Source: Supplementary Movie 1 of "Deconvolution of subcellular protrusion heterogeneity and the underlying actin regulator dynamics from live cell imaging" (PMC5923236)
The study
The authors film the leading edges of migrating epithelial cells, track local edge velocity in small windows (initially about 500 by 500 nm) along the edge, and sort the velocity time series with an unsupervised clustering method.

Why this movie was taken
It is the representative example of cluster assignment on a cell with no drug treatment. A PtK1 epithelial cell is stained with CellMask Deep Red (grey), which was used to see the cell and its edge. Coloured boxes on the edge are probing windows, coloured by the cluster the software assigned: blue, Cluster I; light pink, II-1; yellow, II-2; green, II-3; magenta, III. The colours are computed, not fluorescence. Only protrusion segments of sufficient length were clustered. Single panel, spinning disk confocal, one frame every 5 s, clock printed (0 to 415 s). The scale bar is given as 20 µm, but the related figure gives 10 µm, so the scale is uncertain.

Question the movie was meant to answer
How does the edge move in the stretches given each colour, and how are the colours arranged along the edge and over time?

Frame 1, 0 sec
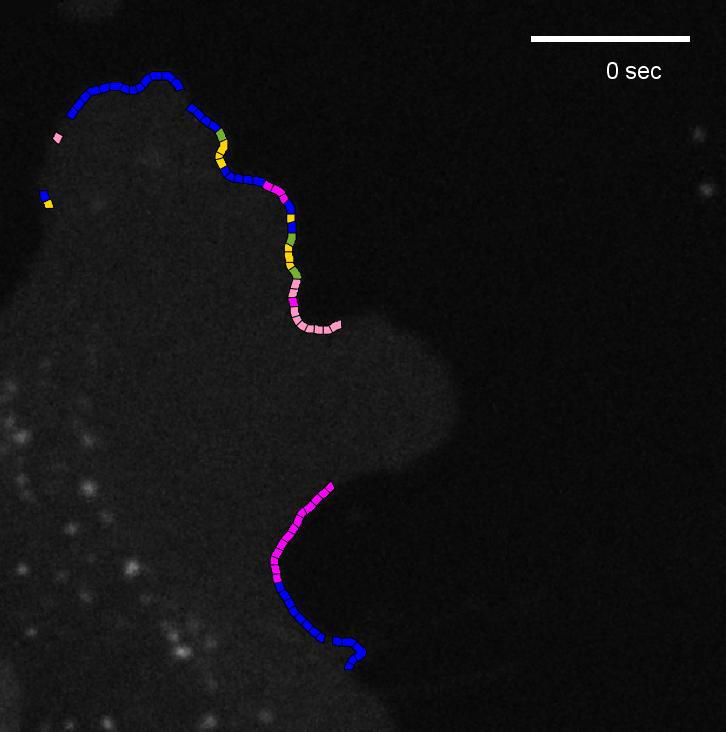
The sheet-like front of a PtK1 epithelial cell is the system here: a lamellipodium pushed outward by actin assembly. In such cells, Arp2/3 nucleates branched filaments, factors such as VASP help them elongate, and growing barbed ends press on the membrane. Membrane tension, retrograde flow, myosin pulling and adhesion oppose or redirect that push, so neighbouring stretches of edge can advance, stall or retract semi-independently. CellMask shows the cell's extent and bright, probably endocytic, puncta deeper inside, but not actin itself.

The experiment asks whether this patchiness contains distinct protrusion programmes. The authors describe Cluster I as fluctuating, II-1 to II-3 as periodic and III as accelerating. Because each label summarises a velocity series, it partly reflects motion still to come; one frame cannot show speed.

At 0 s the front is already uneven, with broad lobes separated by concave bays. Cluster I covers most of the upper lobe's tip, whereas the flank below mixes all five classes over short distances. The bay beneath the blunt central lobe carries a continuous Cluster III run, adjoining Cluster I, suggesting coordination across many windows. The central lobe's tip is unclassified, which does not mean it is inactive: it may be retracting or its protrusion may be too brief.

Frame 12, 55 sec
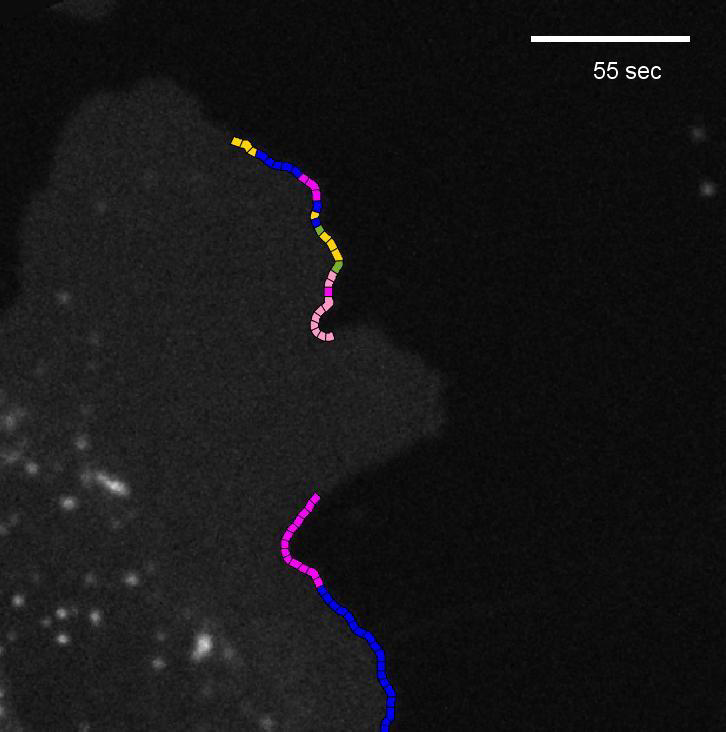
The cell is redistributing its protrusion: the flank of the upper lobe and the edge below the Cluster III bay advance, while the central lobe withdraws. The lobe's tip pulls back and its underside narrows, supporting the earlier guess that it was unclassified because it was retracting; contraction or rearward actin flow probably outpaces assembly there.

The mixed-class flank advances in two stages. Its upper notch, with Cluster I and II-2 windows, fills first, between about 5 and 25 s, while the rest of the flank hardly moves; that lower stretch, carrying all the classes, then moves out from about 30–35 s. Neighbouring sites therefore start separately, and within each stage different classes share the advance. The upper lobe's tip gains little before its Cluster I labels disappear around 30 s, suggesting that bout ended.

Within Cluster III, the upper part barely moves, but the lower end creeps forward and then speeds up after about 35 s, beside Cluster I edge that was already advancing. Actin growth may be strengthening locally or spreading from this neighbour, but membrane stain alone cannot distinguish these.

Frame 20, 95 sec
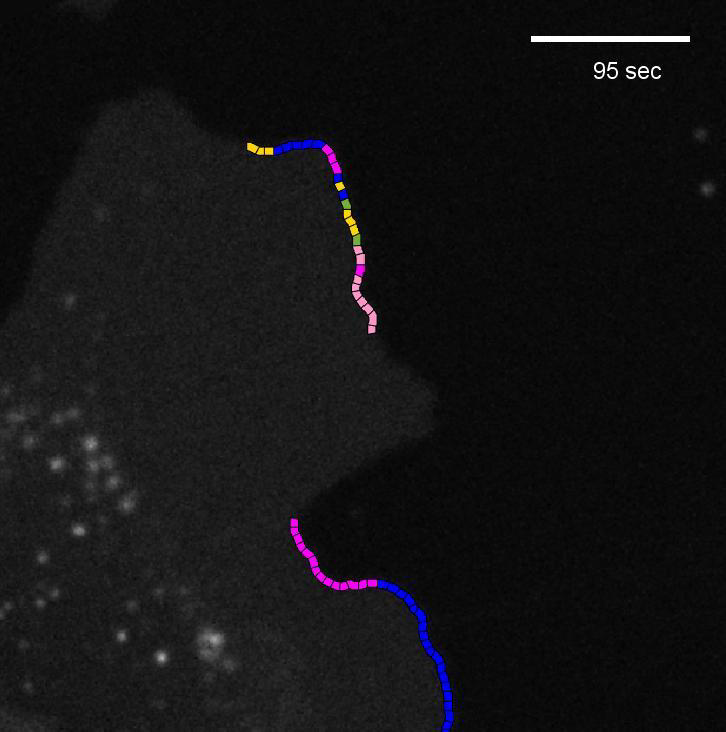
The cell is turning a lobed front into a more continuous one, advancing its recesses while older lobes withdraw. Cluster II-1 edge between the upper flank and the central lobe creeps forward until about 80 s, then surges and nearly fills its hollow by 90 s. The adjoining II-2/II-3 stretch instead moves early, fastest before about 70 s, and stops around 85 s. This offset between neighbours suggests local control of actin assembly, although the central lobe's shrinking upper shoulder also helps flatten the contour.

On the upper flank, Cluster I and its small Cluster III neighbour push out a new shoulder, while the lobe's tip and opposite side retract, so the lobe shifts sideways rather than simply growing.

In the lower bay, Cluster I edge takes the lead and speeds up after about 70 s. Cluster III advances unevenly beside it: its lower end is carried out mainly after 80 s, while its upper end slips back slightly with the central lobe's underside. Contraction or membrane tension probably restrains protrusion there.

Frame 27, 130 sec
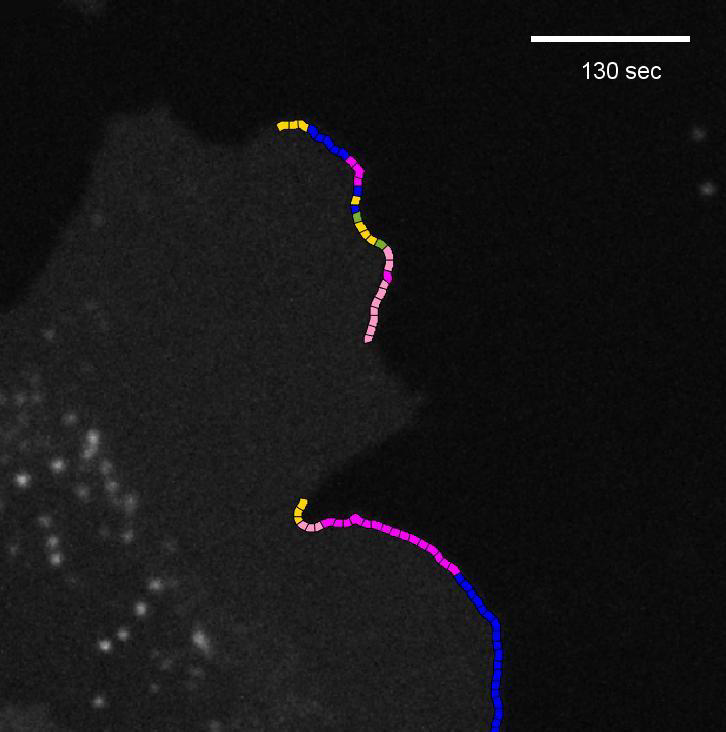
The lower bay has become a forward bulge: its Cluster III edge surges out of the hollow, straightens by about 110 s and is convex by 120 s. Until about 115 s it is the cell's fastest front; then its inner half slows while its outer half keeps advancing beside steadily moving Cluster I, which now keeps pace with it. The drive is probably dying locally rather than along the whole run. In PtK1 cells, accelerating protrusion falls when Arp2/3 is inhibited or when cytochalasin D blocks VASP-dependent elongation (PMC11538677), but this stain shows neither molecule.

At the bay's innermost corner, II-2 and II-1 replace Cluster III by 115 s, after that end slipped back slightly around 110 s. One protrusion bout has probably ended there and another been assigned, though the corner has barely moved since.

On the upper flank, II-1 edge fills its notch and swells forward, mostly by 120 s, while its lower end stays anchored beside the central lobe. Slower II-2/II-3 edge is left as a new hollow. The central lobe shrinks to a point and the upper lobe's old tip retracts, so redistribution continues.

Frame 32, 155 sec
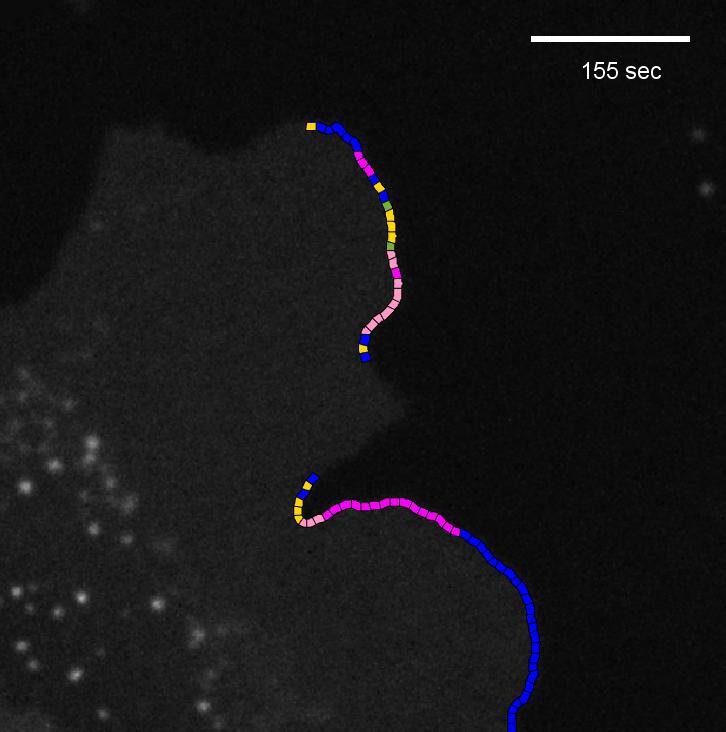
Protrusion is passing sideways between neighbouring stretches of the cell's edge. The II-2/II-3 hollow on the upper flank, slower until now, surges from 130 to about 140 s and then slows, drawing nearly level with the II-1 swelling, whose own advance is fading. This staggering fits out-of-phase cycles of assembly and restraint, though a membrane stretched across a hollow could also even out the contour.

In the lower bulge, the inner Cluster III crest rises until about 140 s and plateaus, supporting local loss of drive. Farther out, Cluster III keeps advancing and quickens after 145 s, building a second crest. Lateral spread of actin-promoting signals is one possibility; separate local bouts are another. Adjacent Cluster I advances steadily, so "fluctuating" does not mean weak net movement, while its far end lags and a notch forms.

The central lobe's tip keeps retracting. New Cluster I and II-2 windows appear at both its bases, probably marking new bouts, but displacement there is still slight.

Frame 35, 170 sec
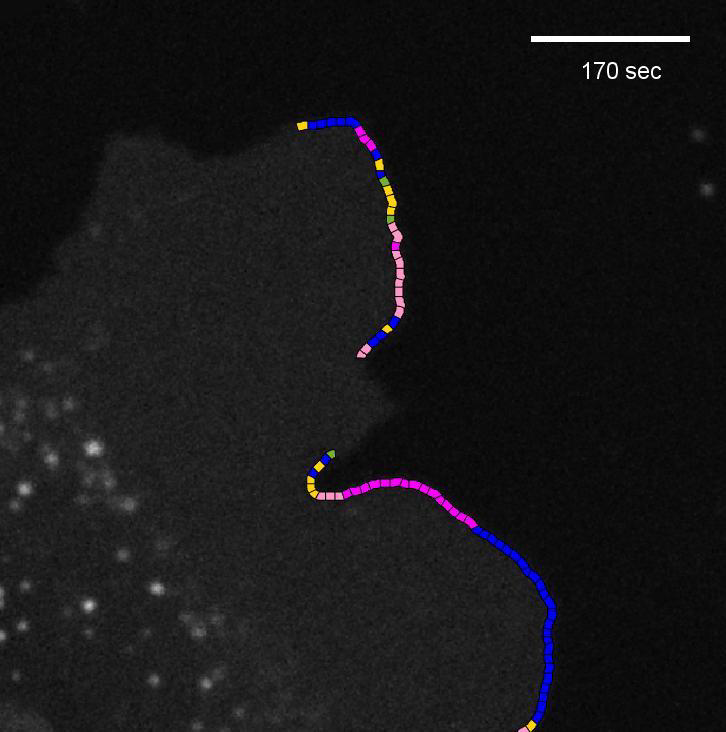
The cell is filling the two recesses that flank its shrinking central lobe, which confirms that the Cluster I and II-2 windows at its bases marked new protrusion bouts. At the upper base the edge barely moves until 160 s, then surges outward. The older II-1 swelling and II-2/II-3 edge above have nearly stalled, so activity has probably handed over to this recess. At the lower base the II-2 corner advances more steadily. The lobe's tip still withdraws between them, so assembly and retraction coexist over a short distance.

In the lower bulge, Cluster III builds one broad crest as its outer part keeps rising. Its inner part also moves forward, mainly after 165 s, so the earlier "loss of drive" looks more like a pause. Cluster I erases its notch by 160 s and keeps advancing, while its counterpart on the upper lobe squares off the shoulder. Local actin growth probably drives these catch-ups, though membrane tension could also help smooth the recesses.

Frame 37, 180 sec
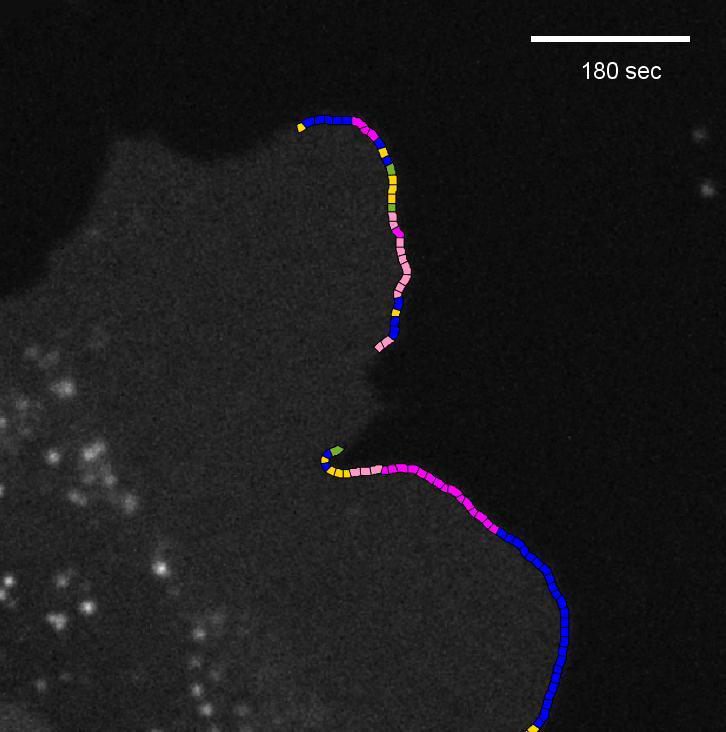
The cell keeps building its front from the recesses while the central lobe collapses between them. At the upper base, Cluster I and II-2 edge moves out, faster after 175 s, until it is nearly flush with the flank above. The II-1 swelling there also renews its advance over a narrow stretch, while the neighbouring II-2/II-3 edge barely moves, so the earlier "handover" to this recess was only partial. A short second push fits the periodic behaviour the authors assign to Cluster II, but one rebound cannot establish a cycle.

At the lower base, II-2 and II-1 edge rises steadily to almost the height of the Cluster III crest, faster than the crest itself. The recess shrinks to a slot under the lobe, whose tip retracts and blunts, mostly after 175 s. Contraction probably dominates at the tip and actin assembly beside it. Farther out, Cluster III and Cluster I advance together and Cluster I loses a shallow dent, so their different labels still accompany shared motion.

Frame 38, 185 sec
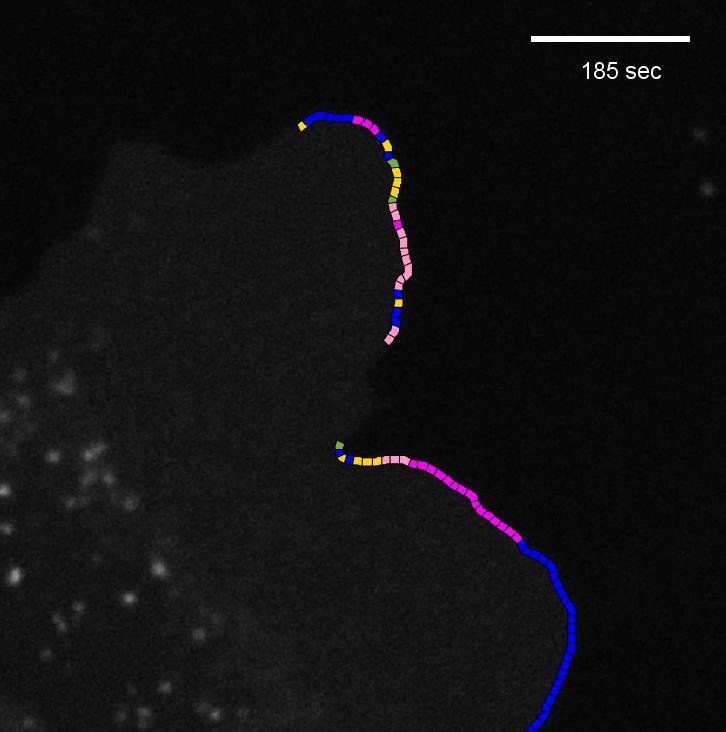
The cell is closing the slot under its central lobe: the II-2 and II-1 edge at the slot's inner corner is the fastest part of the front in this step, now level with the Cluster III crest, so the recess fills from within. The lobe above gives way at the same time, its tip slipping back by roughly as much as it had lost over the previous 10 s. Assembly in the corner and contraction or weakened assembly in the tip probably act side by side.

In the lower bulge, Cluster III edge moves out somewhat faster than before, forming a small step along its middle, while the nearest Cluster I edge moves less, so a shallow dent reappears at the class boundary. Farther out, Cluster I still advances. Stronger filament elongation would fit the acceleration assigned to Cluster III, but one 5 s step cannot separate that from a brief release of adhesion or tension.

On the upper flank, II-2/II-3 edge moves out modestly after barely moving, while the II-1 crest nearly stalls. This alternation supports out-of-phase bouts, without yet establishing a period.

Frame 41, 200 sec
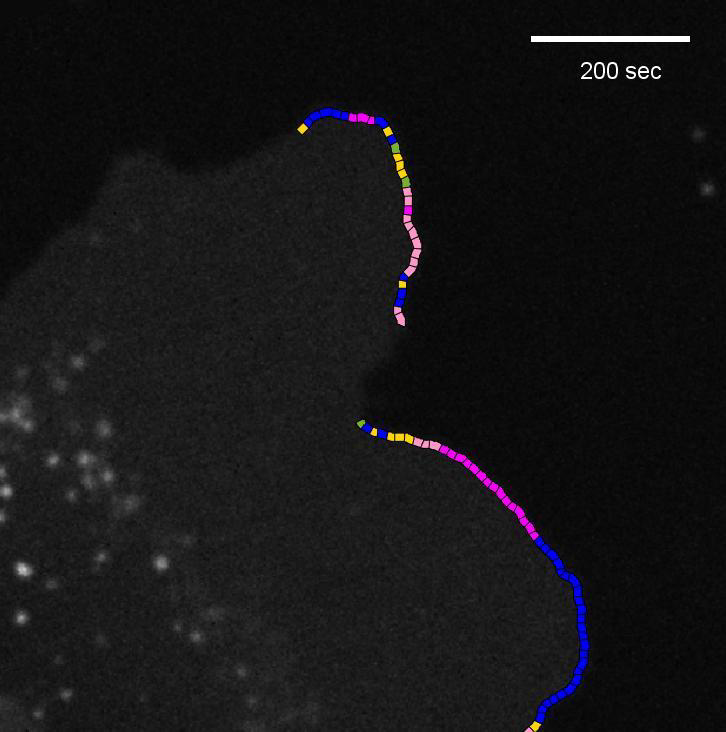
The cell has absorbed its central lobe: what was a protrusion at 0 s is now the floor of a recess. The lobe's tip slips back slightly, mainly by 190 s, but mostly the lower edge climbs past it. There II-2 and II-1 edge rises steadily, carrying the slot's inner corner outward, so sustained assembly probably extends right up to the restrained remnant.

On the upper flank, II-1 edge pushes again at each step and fills its hollow against the II-2/II-3 edge, which moves less. The Cluster I/II-2 stretch below barely advances. This renewed II-1 push fits repeated bouts, but it lies higher than the earlier crest, so it may be lateral spread rather than one site's cycle.

In the lower bulge, Cluster III keeps advancing at the pace it reached at 185 s and smooths its internal step, so that quickening was more than a momentary release. Cluster I fills the boundary dent by 190 s and bulges farther out, while its far end stalls or slightly retracts after 190 s, leaving a new notch beside II-2 and II-1 edge.

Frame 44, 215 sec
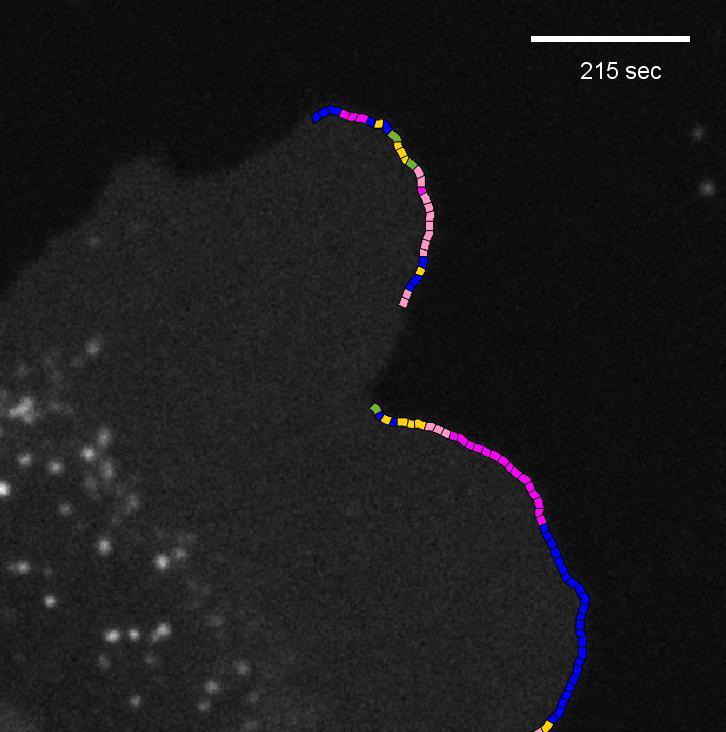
The cell now drives its front mainly through Cluster III edge in the lower bulge, where the outer half advances steadily and farthest and builds a new shoulder by 215 s. Adjoining Cluster I edge has nearly plateaued: its outermost part creeps forward until about 210 s, then slips back slightly, while its far-end notch fills, mostly after 205 s. Here the labels do accompany different motion. Sustained filament elongation probably keeps Cluster III going, while Cluster I's push roughly balances retrograde flow and tension.

On the upper flank, II-1 edge advances at each step and fills the hollow above its earlier crest, and the Cluster I/II-2 stretch below now follows. II-2/II-3 edge lags. This broad advance favours lateral spread over one site's repeated cycle.

The central lobe's remnant no longer holds the recess back: its unclassified floor moves outward and straightens into a slope as the II-2/II-1 side climbs. Weak assembly or membrane tension between advancing flanks could both explain this.

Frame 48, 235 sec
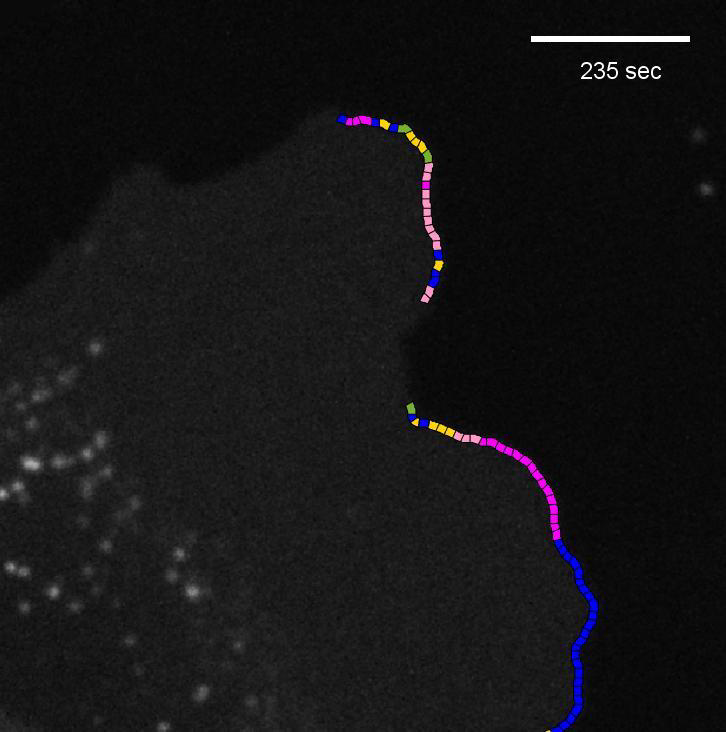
The cell fills the recess left by its central lobe from its deepest part: the II-3/II-2 end at the lower corner and the unclassified floor beside it move outward together at every step, the floor becoming nearly upright by about 225 s. The floor lags where it meets the upper flank, so restraint probably persists there. The neighbouring II-2/II-1 edge, climbing before, nearly plateaus.

On the upper flank, the II-1 crest advances until 225 s, then retracts, mostly after 230 s, while II-2/II-3 edge above and Cluster I/II-2 edge below keep moving out. Retrograde flow or contraction probably now outpaces assembly at the crest. This out-of-phase reversal supports periodic protrusion and spread of activity to both sides.

In the lower bulge, Cluster III slows unevenly, its inner part largely stalling after 225 s. Cluster I fluctuates more clearly: its tip holds until about 225–230 s then juts out, the edge just beyond has slipped back, and its far end advances before levelling off. The earlier balance of push and restraint was therefore local and temporary.

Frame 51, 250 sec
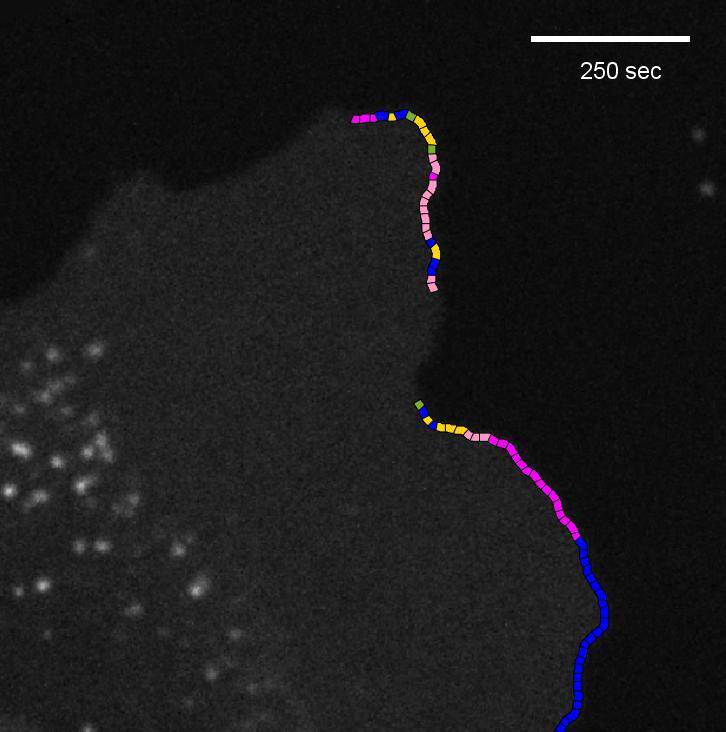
The cell now pushes hardest where it recently lagged, in the floor of the old central-lobe recess next to the upper flank. That unclassified edge swings outward at each step, so the restraint inferred at 235 s has probably eased, and a missing label clearly does not mean an idle edge. Cluster I/II-2 edge just above slips back slightly and the II-1 crest stays hollow, while upper II-1 edge and the II-2/II-3 shoulder advance. Having left the crest, protrusion seems to spread both ways, though two independent bouts could look the same.

In the lower bulge, Cluster III splits: its middle retreats slightly, whereas its outermost part surges between 240 and 245 s with adjoining Cluster I. The notch this opens beside slower Cluster III partly fills by 250 s, perhaps through local assembly or membrane tension. "Accelerating" therefore does not mean continuous advance. Cluster I's tip moves out steadily and broadens, but its far end stalls.

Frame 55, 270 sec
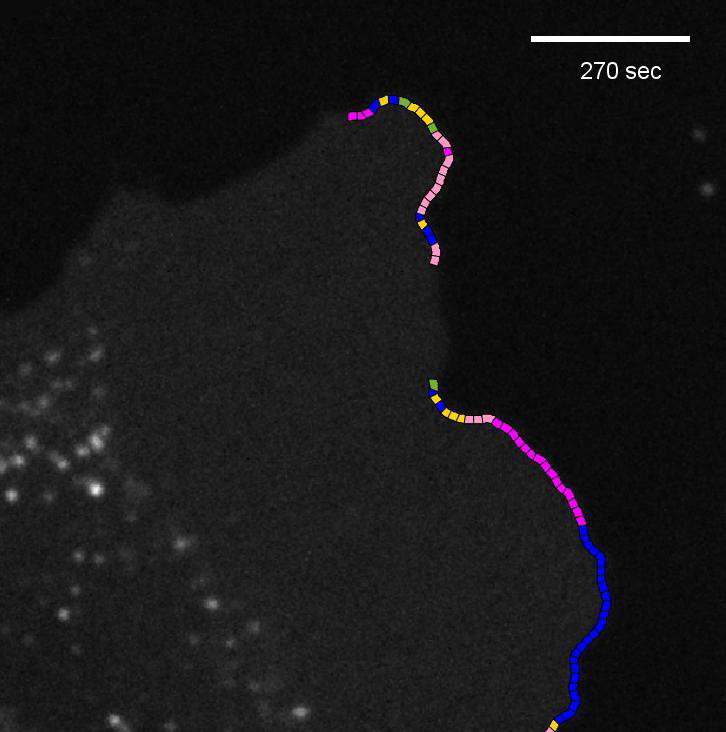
The cell restarts its lower bulge after a pause. Most Cluster III edge creeps until 260 s, then quickens along its middle and outer half, erasing the notch and recovering the earlier slight retreat. The nearest Cluster I edge has a different rhythm: it has been advancing at each step and stops by about 265 s, just as Cluster III picks up. This looks more like a handover across the boundary than one shared release, though two independent bouts could look the same. Cluster I's tip, steady before, nearly plateaus, while the edge beyond it slips back and deepens its notch.

In the old recess, the unclassified bulge advances until about 265 s, but the II-3 corner holds or slips back until 260 s and then swings outward; II-2/II-1 edge beside it climbs steadily throughout.

On the upper flank, II-2/II-3 and upper II-1 edge build a rounded lobe, while the II-1 hollow below stays pinned. Cluster I/II-2 windows slide along a nearly static edge into that hollow, which weakens the idea that protrusion spread both ways: sustained advance is clearest upward.

